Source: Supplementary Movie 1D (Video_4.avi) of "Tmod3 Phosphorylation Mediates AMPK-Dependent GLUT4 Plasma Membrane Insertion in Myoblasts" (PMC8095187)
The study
The authors work with L6 rat myoblasts and ask whether tropomodulin 3 (Tmod3), a protein that caps actin filaments, has a role in how the energy-sensing kinase AMPK affects the actin cytoskeleton, the glucose transporter GLUT4 and glucose uptake.

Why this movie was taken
It is one of a set of four, comparing control and Tmod3-knockdown cells, each with and without the AMPK activator AICAR. This one shows a knockdown cell (shRNA against Tmod3), serum starved for 2 h, with 2 mM AICAR added at time zero. The cell expresses Lifeact-tdTomato, which labels filamentous actin (shown in white). Imaging is by TIRF microscopy, which lights only about 200 nm next to the coverslip, so the signal comes from the underside of the cell. One frame every 15 s for 30 min (121 frames). Single panel. Scale bar 10 µm. The white square marks a representative measurement region spanning the cell edge.

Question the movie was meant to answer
What does filamentous actin near the coverslip do, at the cell edge and in the interior, after AICAR is added to a cell with reduced Tmod3?

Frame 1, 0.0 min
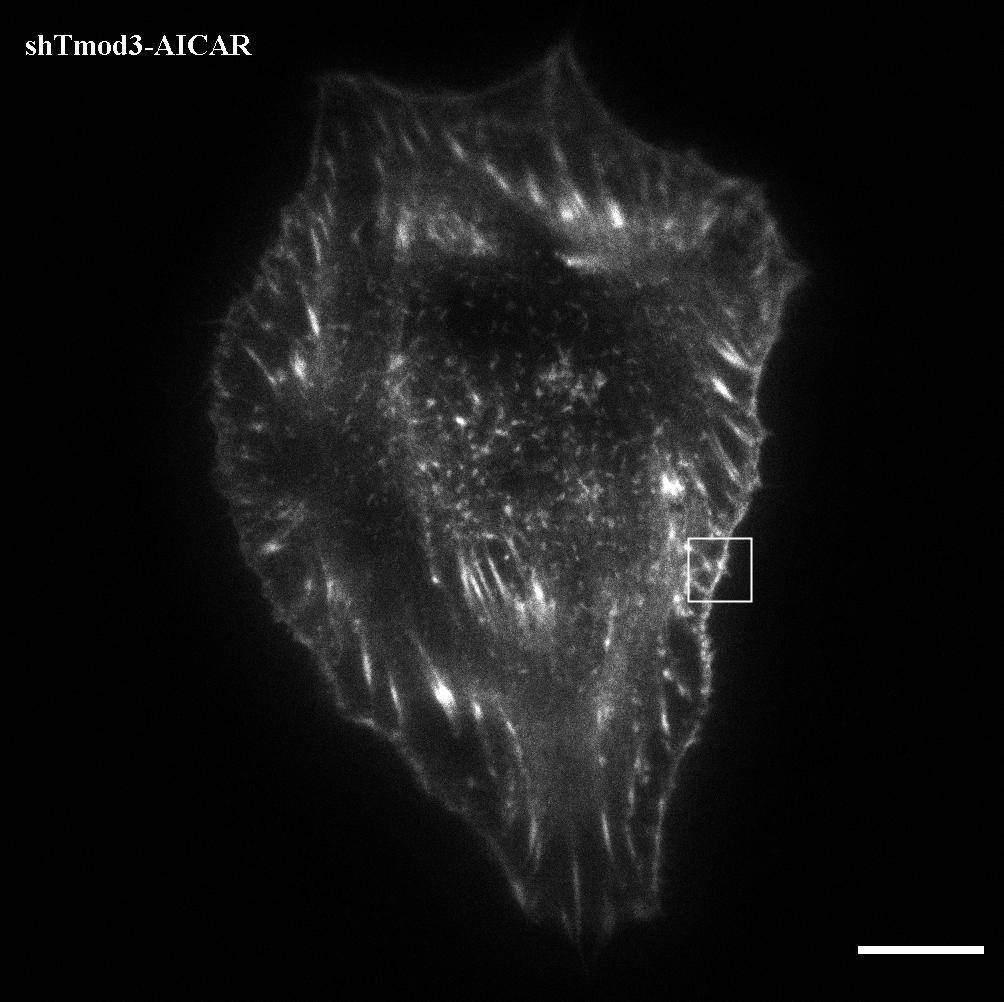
This L6 myoblast, a muscle precursor, rests on a network of actin filaments that sets its shape, anchors it and forms a cortex beneath the plasma membrane, where in muscle cells actin also helps GLUT4 vesicles reach the surface. Filaments grow mainly at their barbed ends and lose subunits at their pointed ends. Tmod3 caps pointed ends and stabilises filaments, especially those coated with tropomyosin, so its knockdown should leave more of them free to exchange subunits. AICAR enters cells and is converted to ZMP, an AMP mimic that activates AMPK. The experiment asks whether that energy signal can still remodel actin when Tmod3 is scarce.

AICAR has only just been added, so this is effectively the starved baseline. The cell is well spread and under tension: Lifeact marks short, thick bundles around the periphery, probably stress-fibre ends at adhesions, and the margin bows inward between pointed corners. A thin, continuous cortical rim follows the edge, with fine spikes along the flanks. The central underside carries scattered puncta and short filaments, possibly endocytic or small cortical actin patches. Darker central areas may have little actin or lie beyond TIRF's reach. Reduced Tmod3 has therefore not abolished bundles or cortex, though this frame alone cannot show subtler defects.

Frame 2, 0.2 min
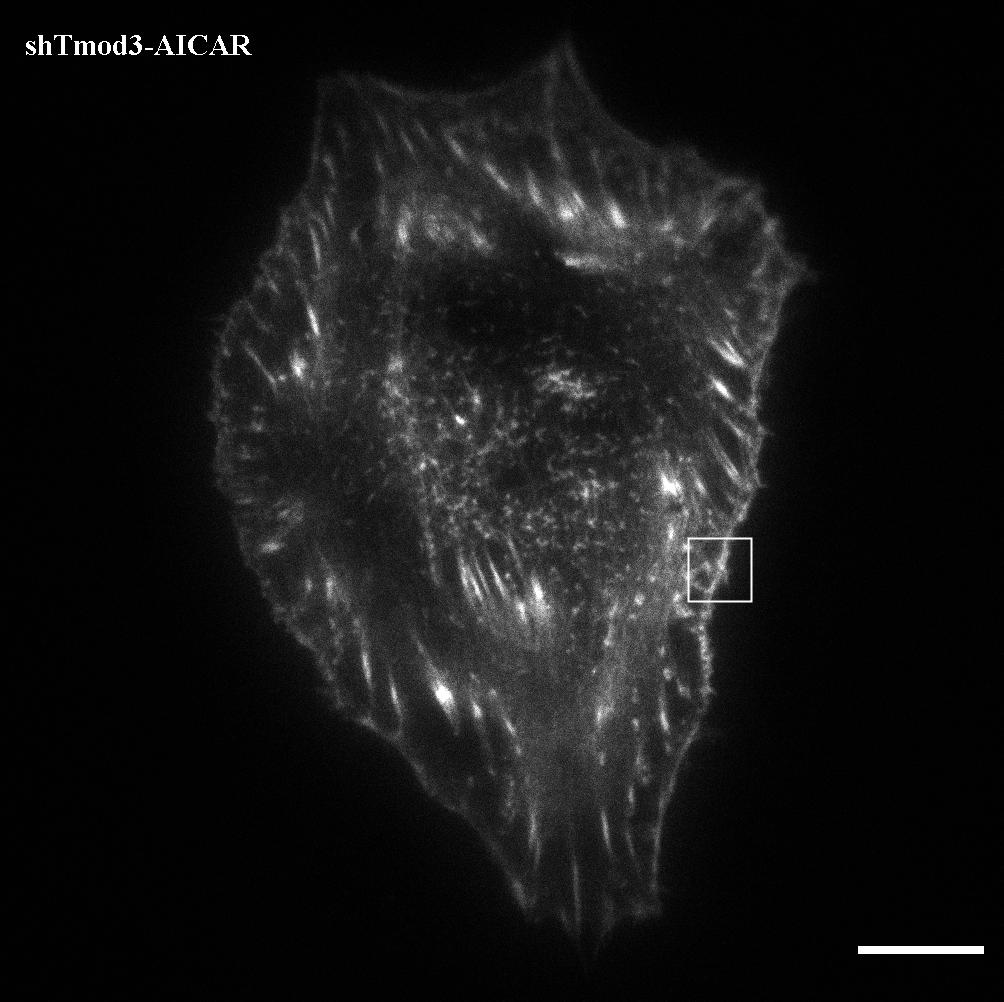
The cell's actin separates into a fast and a slow population within these first 15 s. Across the central underside, most puncta and short filaments have been replaced or rearranged, and few can be matched one to one; one bright spot persists, and the small cluster near the centre stays in place but changes shape. The peripheral bundles and the cell outline hold almost exactly. Such quick turnover suits small branched patches, where in other cells Arp2/3 nucleates filaments that cofilin dismantles within seconds to tens of seconds, although some patches may simply have drifted or left the TIRF layer. The bundles are probably crosslinked and under myosin tension, which would preserve their shape even if subunits exchange inside them.

This is unlikely to be an AMPK response, because AICAR must first be taken up and phosphorylated to ZMP, which usually takes minutes. It is better read as the starved cell's baseline turnover; whether Tmod3 loss speeds it needs the control cells.

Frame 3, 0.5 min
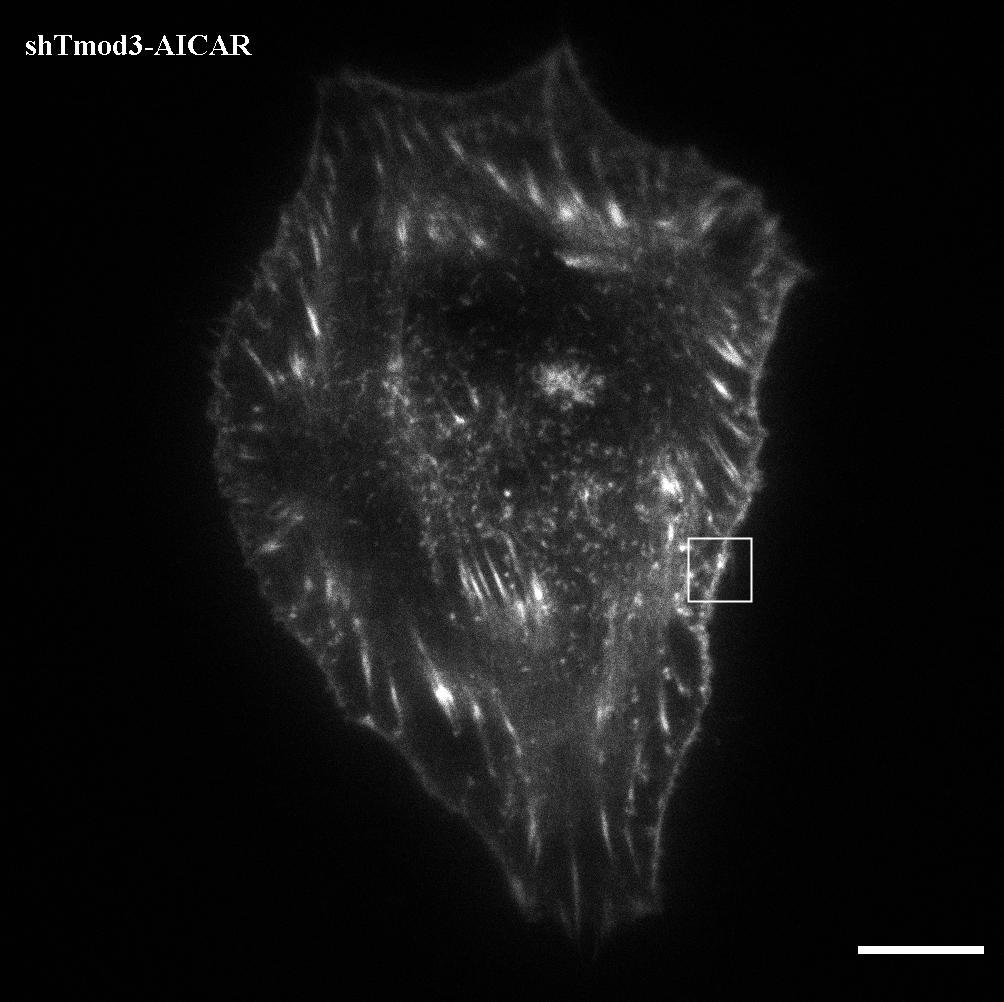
The myoblast is building actin locally in one place on its underside. The small central cluster has filled in over 15 s, from a loose group of short strands into a denser, rounded patch about 5 µm across with a frayed border. Growth this fast without a shift in position suggests a burst of branched assembly, probably by Arp2/3, at a membrane site or around an organelle pressed near it. Existing actin sinking into the TIRF layer could also contribute. Similar transient ventral patches form in other adherent cells, so the burst need not be a response to AICAR.

Around it the finer actin keeps turning over. A compact new punctum has appeared below the patch, while the persistent bright spot has dimmed and now sits at the end of a thin filament. The peripheral bundles and the cell outline are nearly unchanged, so assembly is changing locally without a visible loss of anchorage.

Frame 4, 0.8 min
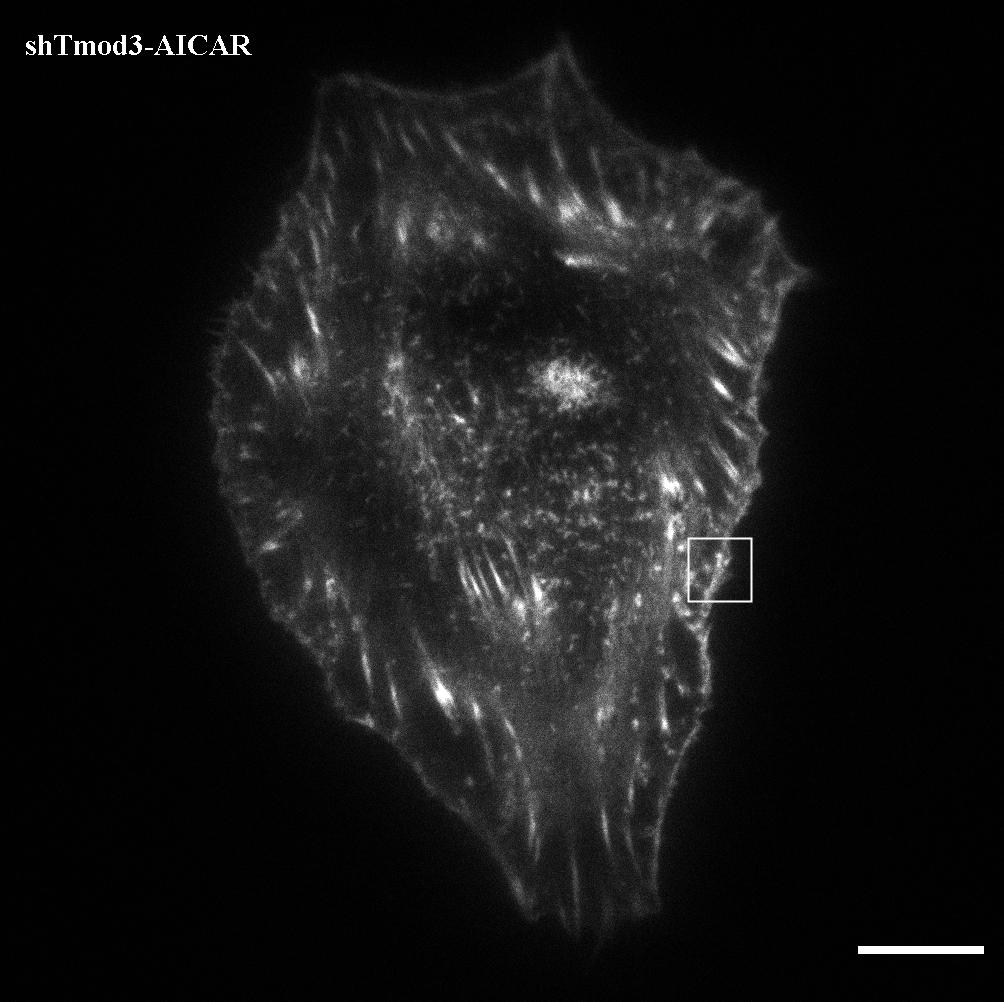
The central patch is still assembling: over these 15 s its dense part has nearly doubled in area, to about 16 µm², and its frayed border reaches roughly 6–7 µm across, while its centre stays put. Growth around a fixed centre fits continued branched nucleation at the rim, probably by Arp2/3, better than a preformed clump drifting in. A descending actin-rich region could still contribute.

Between the patch and the inner bundles, puncta and short strands have rearranged again and look slightly clumpier, but the actin signal there is only about 3% higher. Ordinary turnover or a slight approach of the membrane to the coverslip could account for that, so there is no good evidence of a second round of assembly outside the patch. The compact punctum that appeared last time has already dimmed, in keeping with a short-lived structure.

The peripheral bundles and margin hold, so the net gain is confined to the patch. Under a minute after AICAR, it still cannot be assigned to AMPK.

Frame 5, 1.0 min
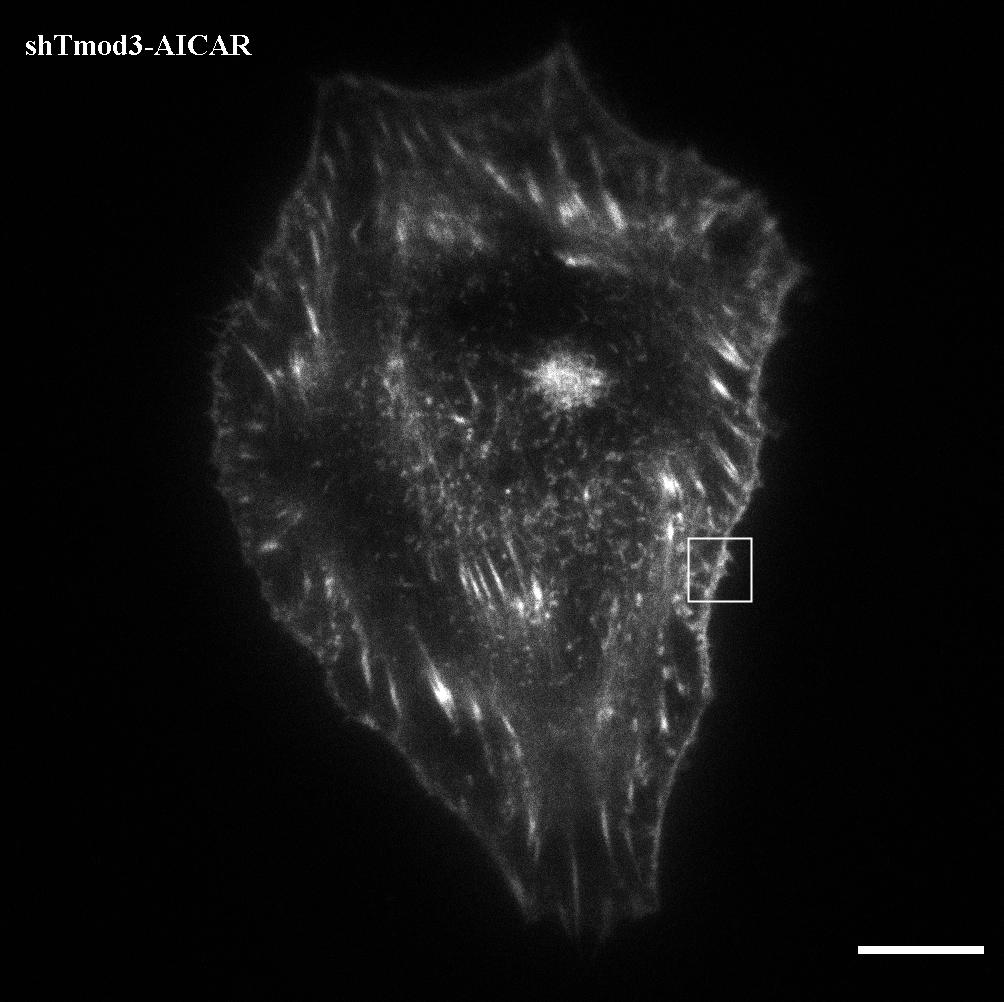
The myoblast's central patch is both filling in and still spreading. Over these 15 s its dense part has grown by about a third, to roughly 21 µm² and about 6 by 5 µm, while its core has become brighter and more even and its border bristles with short filaments. The area added is close to that of the previous two intervals, so assembly still exceeds disassembly and the outward growth shows no clear sign of slowing. A front advancing in all directions from a fixed centre is how ventral actin waves begin in other cells, though these few frames cannot yet separate a wave from a patch that simply fills.

The diffuse interior actin keeps rearranging: clumps between the patch and the inner bundles have become finer, curved strands, but neither this area nor the cortex just below the patch has gained or lost more than a few per cent. The mesh is therefore turning over without net transfer from one side to the other, and the local growth of the patch stands out against it, which argues against a general approach of the membrane to the coverslip.

The peripheral bundles and overall outline hold, so adhesion and tension appear intact. Some puncta inside the measured edge have faded, within the range of ordinary turnover.

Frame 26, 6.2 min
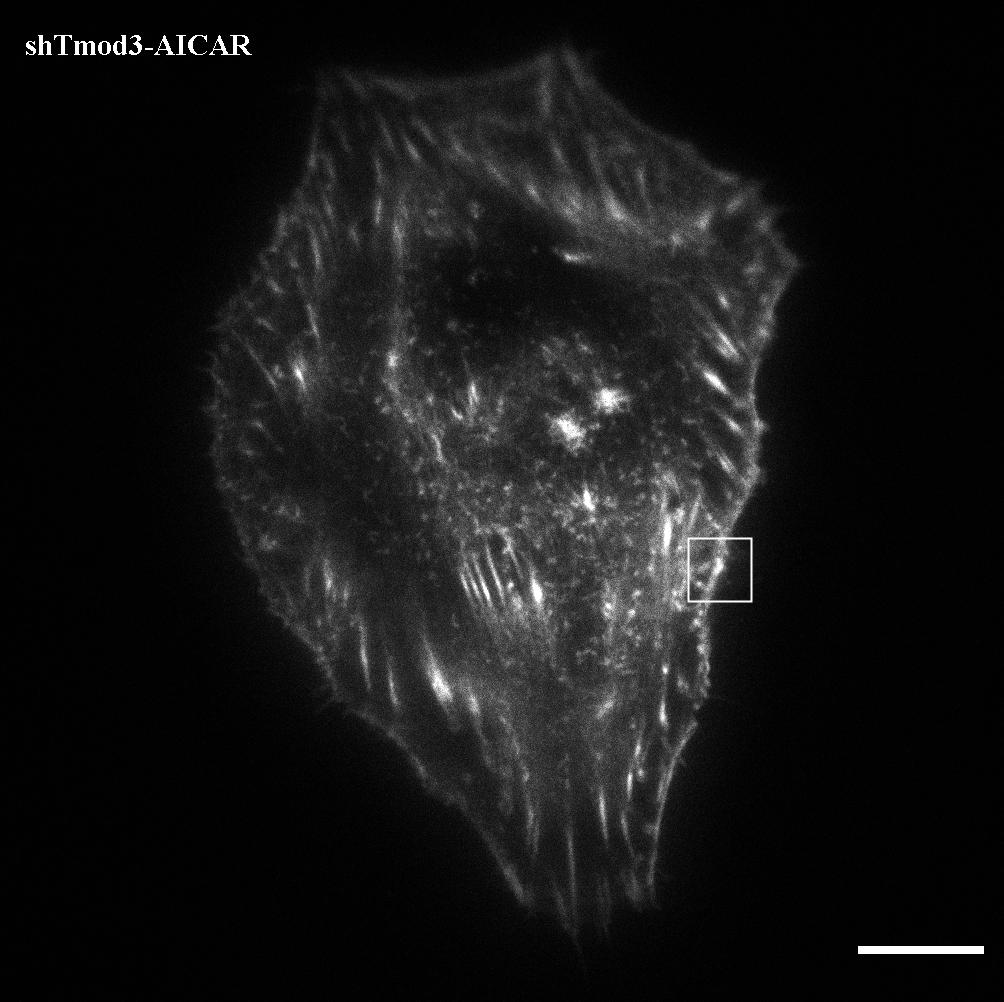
The myoblast has turned its central patch into an expanding ring of actin and then broken that ring up. After spreading to almost 9 by 7 µm by about 2.5 min, the patch lost actin from its centre while its rim stayed bright, so the peak of assembly moved outward at roughly 1 µm/min. The ring opened at about 4 min; the arc toward the far flank dissolved, and the arc toward the narrow end and nearer flank condensed into the two dense foci now present, each about 2–3 µm across. Those foci are therefore remnants of the wavefront. Assembly at an advancing edge with disassembly behind it is typical of ventral actin waves, which in other cells contain Arp2/3 and travel at similar speeds (PMC3206032), and of ventral rosettes that expand and disassemble within minutes (PMC4370635). Arp2/3 itself is not reported here.

Nearer the inner bundles, a short actin rod appeared at about 2 min and brightened until about 5 min; with radiating filaments it now looks star-shaped. It has held its place for several minutes, so it is probably more crosslinked than the puncta flickering around it.

Several bundles near the upper margin have lost their bright ends, which suggests remodelling at adhesions, while most others and the outline hold. The measured edge keeps its thin, beaded rim without obvious ruffling. AMPK could be active by now, but the ring grew from a patch that began too early to need it.

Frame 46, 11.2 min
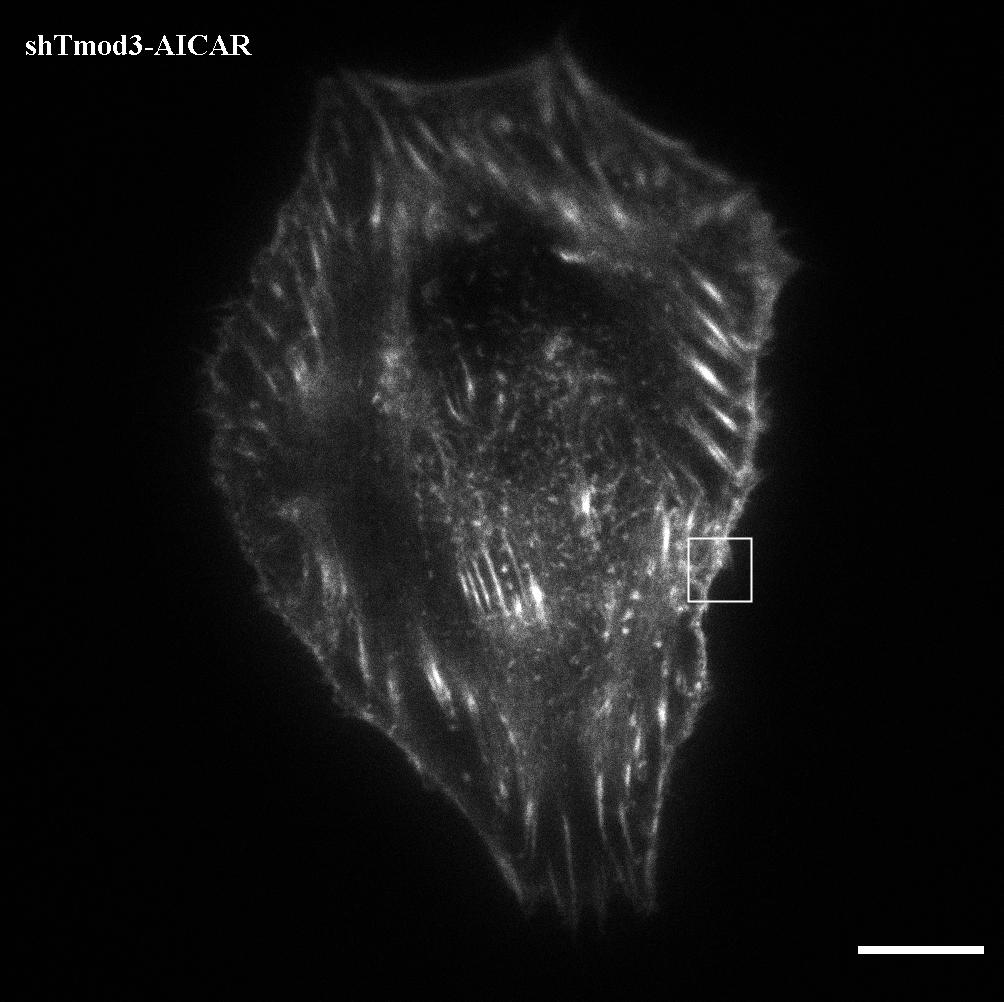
The myoblast has now dismantled both dense actin foci, the one toward the narrow end by about 7 min and the one nearer the flank by about 9 min, so the last parts of the early ring were also transient. Only a dispersed mesh of puncta and short, curved filaments remains there, and it keeps rearranging without building another patch. Photobleaching is a poor explanation, because the mean signal of the cell has held steady and the bundles along the nearer flank are brighter and longer than before.

Those flank bundles are also sliding inward along their own axes, by about 0.4–0.9 µm in these five minutes, while the margin beside them moves little. Myosin tension dragging adhesions toward the cell centre would produce both the movement and the lengthening; growth at the inner end with loss at the outer end could look similar.

The small star-shaped focus has persisted and become a short rod lying roughly along the cell's long axis. Crosslinking and tension, possibly at a ventral adhesion, could produce that change.

At the measured edge, the rim has drawn slightly inward, forming a shallow notch just below, and looks less beaded, with no obvious ruffling. AMPK could contribute by now, but local contraction or ordinary turnover would look similar. Most anchored bundles persist despite reduced Tmod3.

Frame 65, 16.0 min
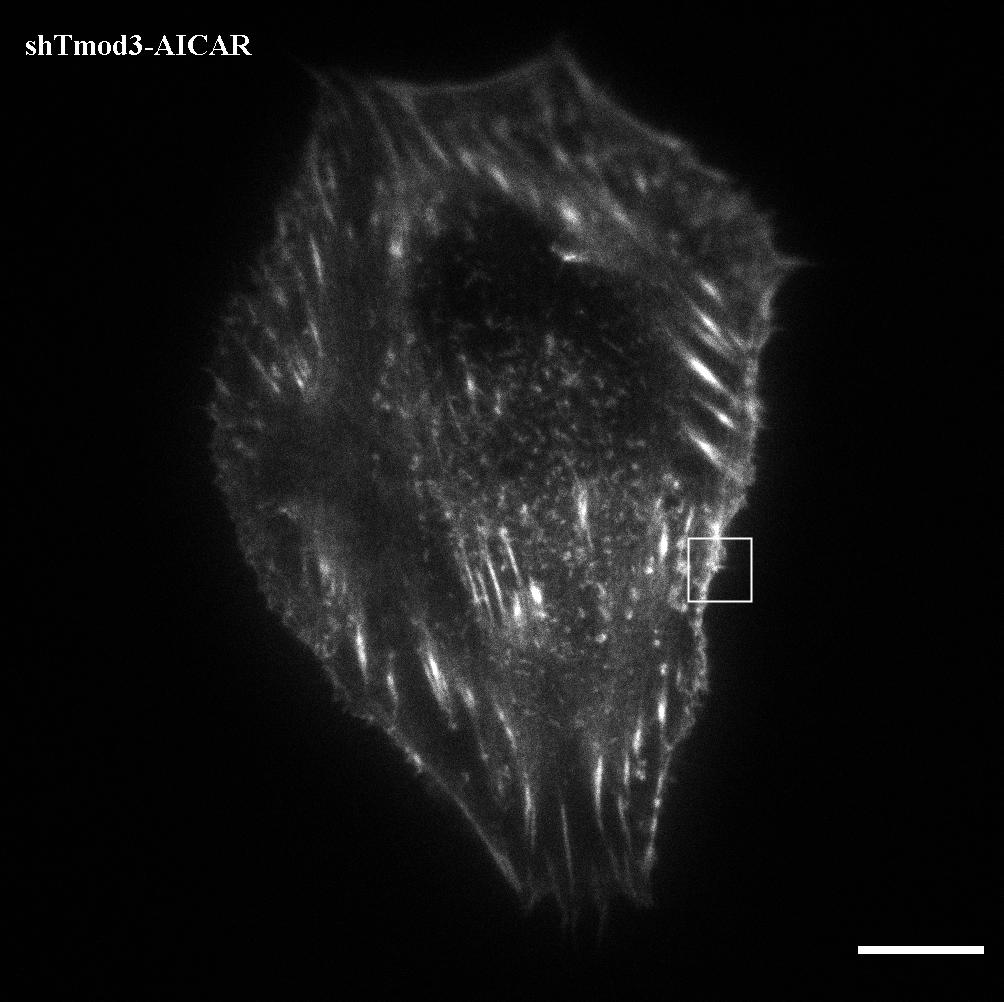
The myoblast holds a steady balance of actin turnover across its underside while its anchored bundles keep sliding. The central mesh still consists of puncta and short, curved filaments in about the same number and contrast as five minutes ago, and no large patch has returned; assembly and disassembly must be nearly matched there, even with pointed ends probably left exposed by scarce Tmod3. The former star-shaped focus is a slimmer, slightly dimmer rod in the same place.

The flank bundles have slid a further 0.8–0.9 µm toward the cell centre and look longer, so they are probably under myosin tension at adhesions that give way slowly. The ventral comb of parallel bundles stays in place. This anchored network outlasts the finer actin many times over.

The margin has retracted slightly at the upper corners, leaving thin spikes, probably retraction fibres still attached to the substrate. At the measured edge, cortical actin brightened near the top of the region, most strongly between about 12 and 15 min, and short spikes project outward, but no broad ruffle forms. This gain was local, since the signal of the whole cell stayed level; AMPK involvement cannot be separated from baseline without the controls.

